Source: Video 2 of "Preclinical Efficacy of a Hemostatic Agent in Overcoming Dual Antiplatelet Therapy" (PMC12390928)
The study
The authors test FPH, a freeze-dried, platelet-derived product, with platelets from coronary stent patients on aspirin and clopidogrel (dual antiplatelet therapy). Human platelets are infused into anaesthetised VWF-HA1 mice (NOD/SCID background), which carry the human A1 domain of von Willebrand factor; their own platelets interact poorly with it under flow.

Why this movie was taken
To compare patient platelets at sites of vascular injury without and with FPH. Cremaster muscle arterioles are injured with a pulsed laser and filmed by intravital fluorescence microscopy (confocal system, 25x water objective). Two stacked greyscale panels, same animal: top, patient platelets before FPH; bottom, after FPH infusion (the paper's low dose, 2.2 × 10^9 particles/kg). Bright signal should be calcein-labelled human platelets, as described for the matching figure; the video caption names no label, and whether FPH is also labelled here is not stated. Frame interval, playback speed, scale and moment of injury are not given.

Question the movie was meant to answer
How do patient platelets behave at an arteriole injury over time, and does this differ between the two panels?

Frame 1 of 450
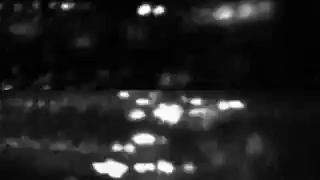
The system is a living mouse arteriole whose blood carries fluorescent platelets from a patient on aspirin and clopidogrel. When a laser damages the vessel wall, von Willebrand factor immobilised there can catch fast-moving platelets through GPIbα. The mouse's humanised A1 domain allows human platelets to make this bond. Captured platelets then normally activate and release ADP and thromboxane A2, which recruit more platelets and switch on αIIbβ3 so that they cohere. Aspirin blocks thromboxane synthesis and clopidogrel blocks the ADP receptor P2Y12, so initial tethering should survive while plug growth and stability suffer. The movie asks whether FPH restores that accumulation, perhaps by supplying adhesive and procoagulant platelet surface.

Before FPH, few platelets are concentrated here: small bright spots and a blurred elongated group lie along one margin, and the middle of the field is nearly empty. After FPH, more and larger bright clusters, several saturated, already lie in rows along what is probably the vessel's long axis, some perhaps on its walls. The two conditions therefore differ from the start. One frame cannot separate adherent platelets from passing ones, and the injury time is unknown. Higher background after FPH, or labelled FPH itself, could also contribute to the difference.

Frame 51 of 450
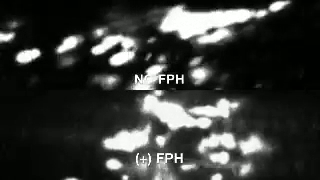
The patient platelets are sticking and cohering in both conditions, so dual antiplatelet therapy has not abolished plug formation. Before FPH, the faint group along one margin becomes a dense, elongated aggregate between frames 5 and 6, together with many separate clusters. So much cannot be built everywhere in one frame, so the focal plane probably moved onto platelets already attached. Real growth follows: the aggregate lengthens into a tapering tail, and many small clusters or single platelets stay nearly in place, so they are probably adherent rather than passing. GPIbα–VWF A1 bonds could arrest them, while thrombin or collagen signalling could sustain αIIbβ3 cohesion despite P2Y12 and thromboxane blockade.

After FPH, neighbouring clusters join into a continuous mass, and further aggregates build up on one side of it. The lowest row becomes shorter and patchier, through either platelet loss or a focus shift. Some clusters fade and return together, which favours changing focus over repeated detachment.

The near absence of platelets before FPH that I described earlier was therefore largely a matter of focus. By frame 51 bright platelets cover about the same share of each panel, near 13%, so early adhesion gives no evidence yet for an FPH effect.

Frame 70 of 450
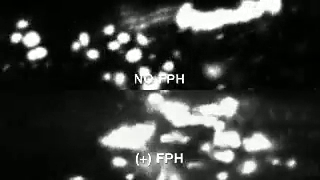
After FPH, the platelet aggregates are linking into a larger network. The main mass extends a bridge to the neighbouring cluster, and the bridge persists once formed. A smaller cluster between the large masses briefly touches one of them, separates, and is then replaced by an elongated group, so some contacts seem reversible. Fibrinogen bridging through αIIbβ3 probably strengthens the lasting ones, but FPH's contribution cannot be seen here.

Without FPH, the large aggregate also persists, and its tapering tail becomes a thick, blunt end as separate pieces join it. A cluster alongside it fades away, through detachment or loss of focus. Elsewhere, the separate clusters smear along one common direction and sharpen again about every third frame, always returning to the same arrangement. This is rhythmic tissue movement, perhaps from breathing or the pulse, acting on firmly attached platelets. The sharp views show that they do not coalesce over this interval, consistent with weak ADP and thromboxane recruitment, though sparse platelet supply could do the same.

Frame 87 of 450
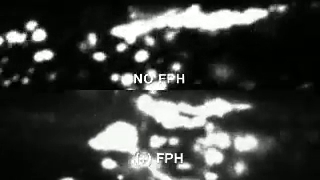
Without FPH, the platelet plug lengthens in a sudden step. Its blunt end extends along the zone where a faint haze had lain, covering two formerly discrete clusters, and the extension persists. The focal plane seems to move briefly and return, but the neighbouring clusters reappear in their old arrangement while the extension is new, so real accretion is likelier than refocusing alone. A curved strand appears among the clusters just beforehand and then vanishes. It may be a platelet string or a moving fragment that joined the plug, but no frame shows the capture. Cohesion under dual therapy can therefore advance in bursts, weakening my suggestion that non-coalescence reflected poor recruitment.

After FPH, the large mass and its upper neighbour join on both sides of a gap, probably through αIIbβ3–fibrinogen contacts, and a tapering tail grows from the far end. A separate mass becomes more compact, perhaps by contraction. The bridge I called persistent has thinned to a doubtful contact, so consolidation is uneven.

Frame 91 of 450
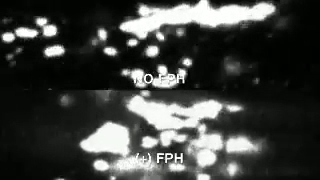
After FPH, the aggregates appear to capture a platelet clump and start losing one. A bulge briefly fills the flank at one end of the large mass, then disappears. A new bright cluster next appears farther along the same side and joins the small pair lying beside the mass. A loose clump may have slid along the plug and lodged where neighbouring aggregates create slow, sheltered flow, though the sequence does not prove they are the same platelets. Meanwhile the tapering tail is pinched to a narrow break and now sits as a nearly separate fragment. Shear probably strains this thin end, where few αIIbβ3–fibrinogen contacts hold.

Without FPH, the extended plug keeps its new length, which strengthens the case for real accretion, although the small pieces beyond its tip are no longer distinct. The surrounding clusters blur and return in their old arrangement, so they remain adherent and the blur is motion or focus. Growth and loss thus coexist after FPH, and this interval shows no clear stability advantage.

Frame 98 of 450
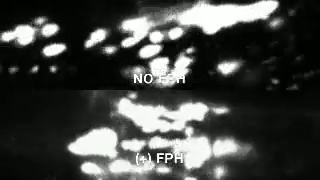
Without FPH, the patient platelets' plug seems to lose its continuity, but it is probably being viewed at a new depth. A narrow neck near the recently extended end opens into a hazy gap just as a faint body on the far side of the lumen sharpens to full brightness. That body sharpened in the same way at frames 79–81. At this matching depth the extended zone is now more than twice as bright as it was then, so platelets added since that time are still there. This strengthens the case for durable accretion, and shear need not have removed anything. Several neighbouring clusters stay put and look larger, with some touching, so adhesion continues despite P2Y12 blockade.

After FPH, two adjoining aggregates fuse into one broad mass and stay fused, probably as platelets fill the space between them. The small row beside it lengthens and breaks contact internally, but its near end now touches this mass. The large mass keeps its shape and internal gap. Both plugs hold together over this short interval, so it shows no clear stability advantage for FPH.

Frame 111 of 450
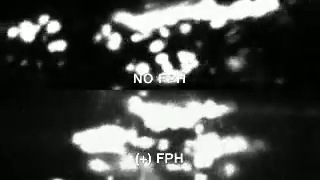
Without FPH, the patient platelets' plug looks continuous again. The hazy gap persists while the far-side body stays sharp, then becomes a dense strip rejoining the terminal clusters at frames 108–109, as that body dims. The two change together and in opposite directions, so the plane has probably returned to its earlier depth. The break at frame 98 and its repair are therefore no evidence for instability or rebuilding under P2Y12 blockade; the extension probably stayed attached throughout. Neighbouring clusters survive repeated brief smears in their old arrangement, so they remain adherent.

After FPH, the platelet masses consolidate. The largest mass loses its internal gap and incorporates the fragment at its tip, while the broad mass joins its downfield neighbour. A third mass extends toward the small row between them, which first breaks into beads and then thins; its platelets may have been incorporated or shed. αIIbβ3–fibrinogen bonds probably hold the new junctions. Both conditions show cohesion, although bright platelets now cover slightly more of the panel after FPH, about 21% against 18%.

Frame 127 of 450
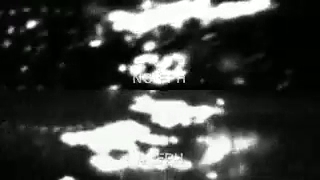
Without FPH, the patient platelets are cohering in one place and being lost in another. The separate clusters in mid-field draw together into a ring-like group that persists, probably through αIIbβ3–fibrinogen contacts, while the main plug keeps most of its length. By contrast, the clusters beyond the plug's near end hold together for most of the interval, then rapidly give way to small scattered spots. A neighbouring clump curls open, elongates and shrinks to fragments. Flow probably sheared these weakly anchored platelets away, although defocus could hide some. I called such clusters firmly adherent, but their attachment was only temporary. The evenly spaced dots may be single moving platelets recorded repeatedly, not many attached ones.

After FPH, the masses change little until the end, when one abruptly merges with the row beside it and another turns hazy and patchy. Such simultaneous change suggests a focus shift, so neither fusion nor loss is secure. The steadier period fits stronger cohesion with FPH, but does not prove it.

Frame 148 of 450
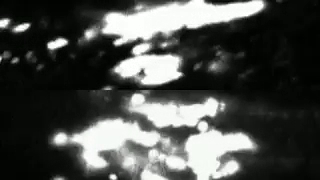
After FPH, the platelet aggregates prove to be stacked at different depths in the vessel. The large mass fades to haze just as its hazy neighbour becomes dense and sharp, and the large mass then returns with much of its former shape. Loss and regrowth that fast and that coordinated are unlikely, so a focus shift dominates. This corrects frame 127: the patchy mass was out of focus, not being shed. The row that seemed to merge with the large mass is now in pieces, so that fusion is unsupported. Smooth round bodies that persist at the margins are probably small adherent platelet clusters; swollen procoagulant platelets are possible but unproven.

Without FPH, the ring-like group stays beaded around an open centre. It looks nearly solid at frame 145, open at 146, and nearly solid again at 147–148, in step with the rhythmic movement that smears every attached cluster nearby. The filling is therefore motion, and no closure by αIIbβ3–fibrinogen cohesion can be claimed. The main plug breaks briefly near its far end and rejoins, while the scattered platelets beyond its near end keep changing position, as expected for passing or briefly tethered ones.

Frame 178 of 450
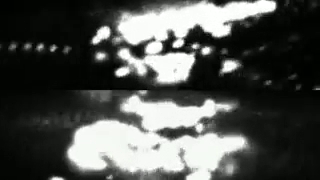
After FPH, the patient platelets join two large masses into one. The hazy space between them fills in stages and ends as dense aggregate with only small holes and a narrow cleft. Both masses stay recognisable throughout, so platelet accretion, probably held by αIIbβ3–fibrinogen bonds, is likelier than refocusing alone, though the aggregates' different depths could still make them overlap. The round body on a thin neck at one end disappears early, either absorbed or detached, so it was not the lasting marginal cluster I suggested at frame 148. The aggregate nearest the opposite wall remains separate.

Without FPH, the ring-like group keeps alternating between beads and a filled mass with the tissue's rhythm. Near the end it appears to split into one compact mass and a loose, fragmented side. Many nearby clusters sharpen at that moment, including the far-side body, so a depth change is likelier than weak cohesion under P2Y12 blockade. The main plug persists and gains lobes on its lumen-facing flank, some perhaps only brought into focus. Bright platelet area grows in both conditions, to about 20% of the panel here and 29% after FPH. This interval favours FPH for merging, without proving its cause.

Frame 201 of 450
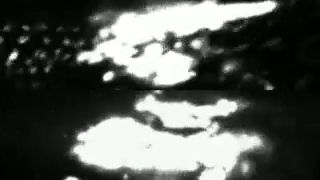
Without FPH, the patient platelets join the former ring to the main plug. Contact between the two bodies comes and goes at first, partly through a change of depth, and then holds in every frame from about 190. αIIbβ3–fibrinogen bonds probably keep these contacts despite P2Y12 blockade. The last step, which also seems to take in the small clusters beyond the plug's near end, coincides with one of the regular smears, so that part is doubtful. One cluster beside them stays separate. More rows of evenly spaced dots cross the open lumen, so more platelets are probably passing and available for capture.

After FPH, the joined mass becomes nearly solid as its cleft, end notch and most holes close and stay closed, which strengthens the case for real fusion. Its far tip turns hazy, then dense again. The neighbouring mass touches it, then separates there while a small cluster nearly bridges the gap farther along, so that contact is reversible. Since both conditions now consolidate, the advantage I gave FPH at frame 178 is weaker.

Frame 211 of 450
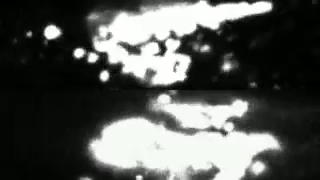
Without FPH, the injury probably captures a new platelet clump. A body larger than the passing platelets appears abruptly beyond the plug's near end and holds its place while nearby platelets keep shifting, so it is adherent, probably first through GPIbα–VWF A1 and then αIIbβ3. Its arrival is not seen, so refocusing onto an attached clump is possible. The rows of passing platelets thin out almost completely, so supply to the plug may fluctuate.

The pointed near end of the plug repeatedly resolves into separate round bodies and blurs back together, while the hole in the former ring opens and closes in step. Rhythmic motion explains this better than rapid bond making and breaking. The former ring nevertheless stays joined to the main plug through both phases, so that junction is real.

After FPH, the joined mass stays nearly solid while the tissue shifts, supporting lasting cohesion. The smaller mass becomes hazy at one end as round bodies elsewhere sharpen, suggesting a depth change rather than shedding; its near-bridge resolves into a compact cluster without securely joining the masses.

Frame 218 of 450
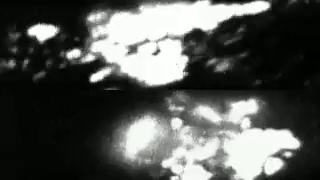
After FPH, the joined platelet mass appears to come apart, but it is probably being viewed at a new depth. It stays nearly solid at first, then within a few frames its broad end shrinks to a bright core in a wide halo, while its middle resolves into small clusters and its opposite end stays dense. The smaller mass breaks up at the same moment, and round bodies sharpen between them. This new view then holds with no visible drifting fragments, so sudden embolisation is less likely, though not excluded. The "nearly solid" mass I took as evidence of lasting fusion was therefore partly overlapping out-of-focus signal from aggregates at different depths.

Without FPH, the plug persists and passing platelets reappear on both sides of it, so supply has resumed. The recently captured clump stays attached, supporting real adhesion. Its final broadening could be new capture, but nearby clusters elongate together and the ring's hole narrows, which favours motion blur.

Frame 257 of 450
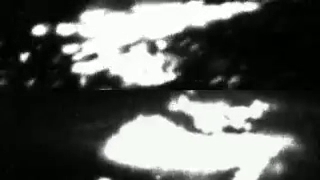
Without FPH, the patient platelets extend the plug's near end by local capture. A round body becomes distinct there and stays attached, and a second elongated cluster then appears beside it. Both end as finger-like projections joined to the plug, though blur may exaggerate the last links. Small platelets keep passing and probably supply this growth. The earlier captured clump stays attached but quickly returns to a compact shape, so its broadening at frame 218 was blur.

After FPH, the large mass becomes solid again at frame 220, falls back into the hazy, broken view at 225–230, and is solid once more from 231. Its shape and extent return each time, which strongly supports a depth change over embolisation. It then stays solid while the smaller mass alternates between hazy and sharp views. Cohesion of the large mass through αIIbβ3–fibrinogen bonds is likely, but saturation hides any internal gaps. During another brief change of view, a row of faint, evenly spaced dots passes between the large mass and the open lumen, so blood probably still flows past it and the vessel is not fully occluded.

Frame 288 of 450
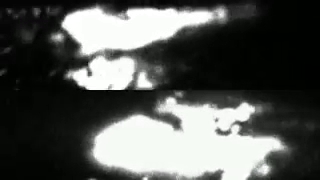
Without FPH, the platelet aggregate separates into two bodies. The newly captured projections first resolve into discrete clusters and gaps open around the former ring. Its connection to the main plug then narrows to a single column and finally gives way to a hazy cleft. Weak αIIbβ3–fibrinogen contacts under P2Y12 blockade could have yielded to flow. However, the captured clump, the linking clusters and the plug's tapered tip dim to haze roughly in place, so a depth change probably hides some surviving platelets. The finger-like attachments I described at frame 257 were therefore largely blur. Both main bodies persist, and small passing platelets still reach the near end, so supply continues.

After FPH, the smaller mass turns its narrow contact with the large mass into a broad junction, which holds while round bodies elsewhere stay distinct. Local accretion and cohesion are plausible, but the aggregates lie at different depths, so overlap could contribute. The large mass keeps its shape. This interval favours FPH for visible continuity, but does not show stronger bonds.

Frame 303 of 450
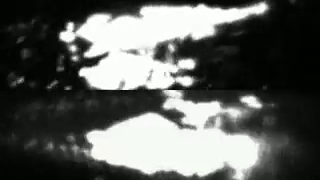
Without FPH, the patient platelets' two main bodies reconnect, so the separation at frame 288 was either brief or largely a depth effect. The plug's tapered tip and several small clusters sharpen out of haze where faint signal already lay, which favours refocusing. The cleft then partly fills and the clusters briefly look like projections before resolving into round bodies, so some real cohesion is possible. A large, smeared clump abruptly appears beyond the near end and is gone shortly afterward, leaving a few small round bodies there. It was probably a passing platelet clump that mostly failed to attach; weak αIIbβ3 activation under P2Y12 blockade could contribute.

After FPH, the large mass turns hazy and then solid again within a few frames, another depth change rather than breakup. The smaller mass's broad junction returns as a narrow contact, so it was partly overlap. Faint dots now line the near end, so platelets still reach this plug. The visible continuity advantage I gave FPH at frame 288 is weakened.

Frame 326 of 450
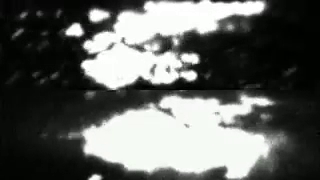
Without FPH, the flow tears a piece off the patient platelets' plug. The round bodies at its near end briefly join it, then separate as a column. A corner of the plug splits away with them, and the largest clump moves off along the vessel, stretches and disappears. Two compact clusters stay behind, detached from a shortened plug. This ordered sequence, with directed movement, favours true embolisation over refocusing. αIIbβ3–fibrinogen contacts left weak by P2Y12 blockade could explain it. The former ring and the rest of the plug persist.

The clump's path suggests that the near end is downstream, so some dots I read there as incoming supply, and the transient clump at frame 303, may instead be shed platelets.

After FPH, the large mass stays solid, and the smaller mass links to the neighbouring marginal cluster and broadens its junction again. Overlap in depth could contribute. No comparable clump leaves, so this interval favours FPH stability, although a thin streak at its near end may be small-scale shedding.

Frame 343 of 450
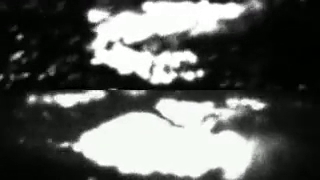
Without FPH, the patient platelets' plug sheds again. One compact cluster left beyond its near end disappears first. The former ring's body then draws out to a point and abruptly loses much of its outer flank, leaving a thinner body and a brief faint streak off its end. The loss persists while neighbouring edges stay sharp, so embolisation is likelier than refocusing and the near end is probably downstream. P2Y12 blockade may leave the αIIbβ3–fibrinogen contacts too weak to resist flow. Even so, both main bodies remain joined around a small hole, and the other cluster now touches the plug, so some cohesion survives. I said at frame 326 that both clusters stayed behind; only one lasted.

After FPH, the large mass holds its bulk and tapers to a point trailed by small platelets, perhaps minor shedding. A haze near the opposite margin becomes an elongated aggregate, through new accretion or focus change. The smaller mass's cleft reopens and its marginal link breaks, so cohesion is uneven, though no comparable piece is lost.

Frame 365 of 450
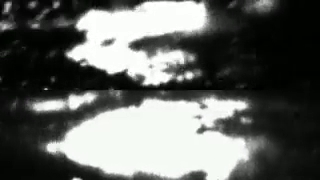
After FPH, the platelet masses consolidate again. The smaller mass first shrinks and its marginal neighbour fades, then both return, so focus changed early on. The long cleft to the large mass then narrows and closes, leaving the two continuous, while the marginal cluster rejoins with only small gaps. αIIbβ3–fibrinogen cohesion could hold these junctions, but overlap between depths and saturation could also hide a remaining cleft. The probably downstream tip lengthens into a knob on a narrow neck, as if flow were drawing out weakly held platelets. The row along the opposite margin first becomes a long strand, then beads and shortens, so cohesion there is reversible.

Without FPH, the plug abruptly loses its tapered far tip and keeps a blunt end. Shedding is possible, but no fragment is seen leaving, and this tip has previously returned from haze. A round body briefly appears at the opposite end. The final broadening there coincides with smeared passing platelets, so new capture is uncertain. Visible continuity favours FPH, without proving stronger bonds.

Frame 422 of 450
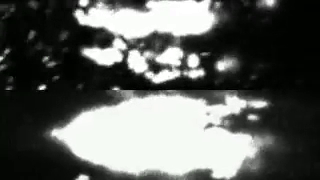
Without FPH, the patient platelets' second body, the former ring, sheds a clump and then opens up while the main plug persists. Its early thinning to a narrow contact reverses within a few frames as many features brighten together, so that was a depth change. It then lies as a dense, elongated body whose probably downstream end draws out to a point. At frame 401 that point lies free as a teardrop-shaped clump just beyond the end; by the next frame it has gone and the body is blunt and shorter. This is the second departure caught directly, and a true embolisation. In the last two steps the body opens into separate clusters across a dark cleft, which stay roughly in line. Local disaggregation or a thinner optical section through loosely packed platelets could both explain that. Weak αIIbβ3 contacts under P2Y12 blockade would fit the shedding; in other work P2Y12 blockade multiplied embolisation from arterial thrombi [PMC2853564]. The plug's tapered far tip reappears and then goes again, so the shedding I considered at frame 365 was probably a depth change. Passing platelets remain plentiful.

After FPH, the large mass stays solid and continuous with the smaller one, apart from one brief depth change. Its downstream tip alternates between blunt, pointed and knobbed, once with a detached speck, suggesting minor shedding or refocusing. The opposite-margin row disappears. Visible cohesion again favours FPH, though saturation could hide gaps.

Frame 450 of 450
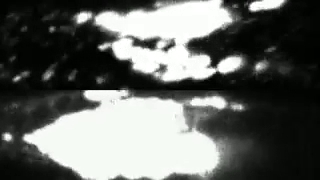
Without FPH, the patient platelets' plug sheds once more and ends smaller. The elongated cluster at its near, probably downstream, end, already cut off by the cleft, vanishes between frames 428 and 429 while its neighbours hold their outlines, so embolisation is likely, though no departure is seen. Later, pieces on the opposite side brighten and the remaining clusters look linked to the main plug. That coordination favours a change of depth, to a view much like that before frame 401. In this matching view the former ring's body covers about a third less area than it did then and its near end has drawn back, so platelets really have been lost. The opening at frame 422 was therefore at least partly true disaggregation.

After FPH, the large mass stays solid until the end, when it and its marginal cluster shift together. Their junction gives way to haze, as it did during the brief depth change in the previous interval, so separation is unlikely. A speck beyond the downstream tip may be minor shedding.

Overall, dual therapy permits plug formation, but pieces are repeatedly lost and the bright area falls from about 32% of the panel near frame 310 to about 22%. After FPH it keeps growing, to about 44%. This is consistent with stronger platelet cohesion, although saturation, focus and possibly labelled FPH prevent attributing it securely to FPH.

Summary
Human platelets circulate in a mouse arteriole whose humanised VWF A1 domain can tether them through GPIbα at laser injury. Activated αIIbβ3 then probably holds them together through fibrinogen, despite aspirin and clopidogrel.

Without FPH, attached platelets come into view at frame 6 and the plug lengthens, with a lasting extension around frame 82. A ring-like second body forms by 127 and stays linked to the plug in most frames from about 190. Bright platelets reach about 32% of the panel near frame 310, then fall to about 22%. Clumps are seen leaving at 313–321 and 401, and further pieces are lost around 121, 335 and 429. Both bodies survive in reduced form.

After FPH, bright clusters start at a similar area (about 13% in both panels at frame 51) and join into larger masses by 98–111. The largest looks nearly solid by 201 and is continuous with the smaller mass from about 360. The area rises to about 44%, with no late decline. The apparent breakups at 132–137, 216–219 and 225–230 were depth changes. So was the break at 98 without FPH, and many brief fusions there were smears from tissue movement repeating about every three frames.

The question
Partly. Dual therapy does not abolish adhesion or cohesion: early accumulation is about equal in the two panels. They diverge later. Without FPH the plug grows, sheds pieces and shrinks; after FPH it keeps growing, and no comparable clump is seen leaving. This supports larger, steadier accumulation after FPH.

It does not prove that FPH caused it. The movie shows one animal and probably one injury per condition, always in the same order, with unknown timing. Video 3 of the paper appears to reuse this FPH recording, so it is not a second example. Saturation, cropping, focus and higher background could enlarge the apparent plug or exaggerate the late decline. Labelled FPH is a less likely contributor: in Video 1 it makes the whole lumen glow, whereas here the lumen stays dark, though display settings may differ.

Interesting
First, the plug without FPH grows, shrinks and keeps a core. Non-occlusive arterial thrombi normally grow, shrink and then stabilise, with a P-selectin-positive core inside a looser shell [PMC13004377], and P2Y12 blockade increases embolisation [PMC2853564]. Shedding is mainly from one end, the downstream one judging by the departing clumps. Confidence is high for shedding and low for the mechanism. P-selectin and fibrin labelling with measured flow would test it.

Second, small passing platelets are several times more numerous beyond the near end without FPH. After FPH they almost vanish at about frames 205–300 but return when the view changes at 301. Much of the difference may therefore be depth or background rather than platelet consumption. Confidence is moderate for the difference and low for its cause. Platelet counts, flow velocity and fixed focus and exposure would separate these.

Third, the large mass after FPH grows from several separate foci that later merge. FPH might bridge them, but thrombin is at least as good a candidate: in Video 3, with the thrombin inhibitor bivalirudin added, platelets stay as scattered clusters and no such mass forms. Confidence is moderate for merging, because depths overlap, and low for either mechanism. Labelling FPH, platelets and fibrin separately, with fast z-stacks and αIIbβ3 blockade, would test it.

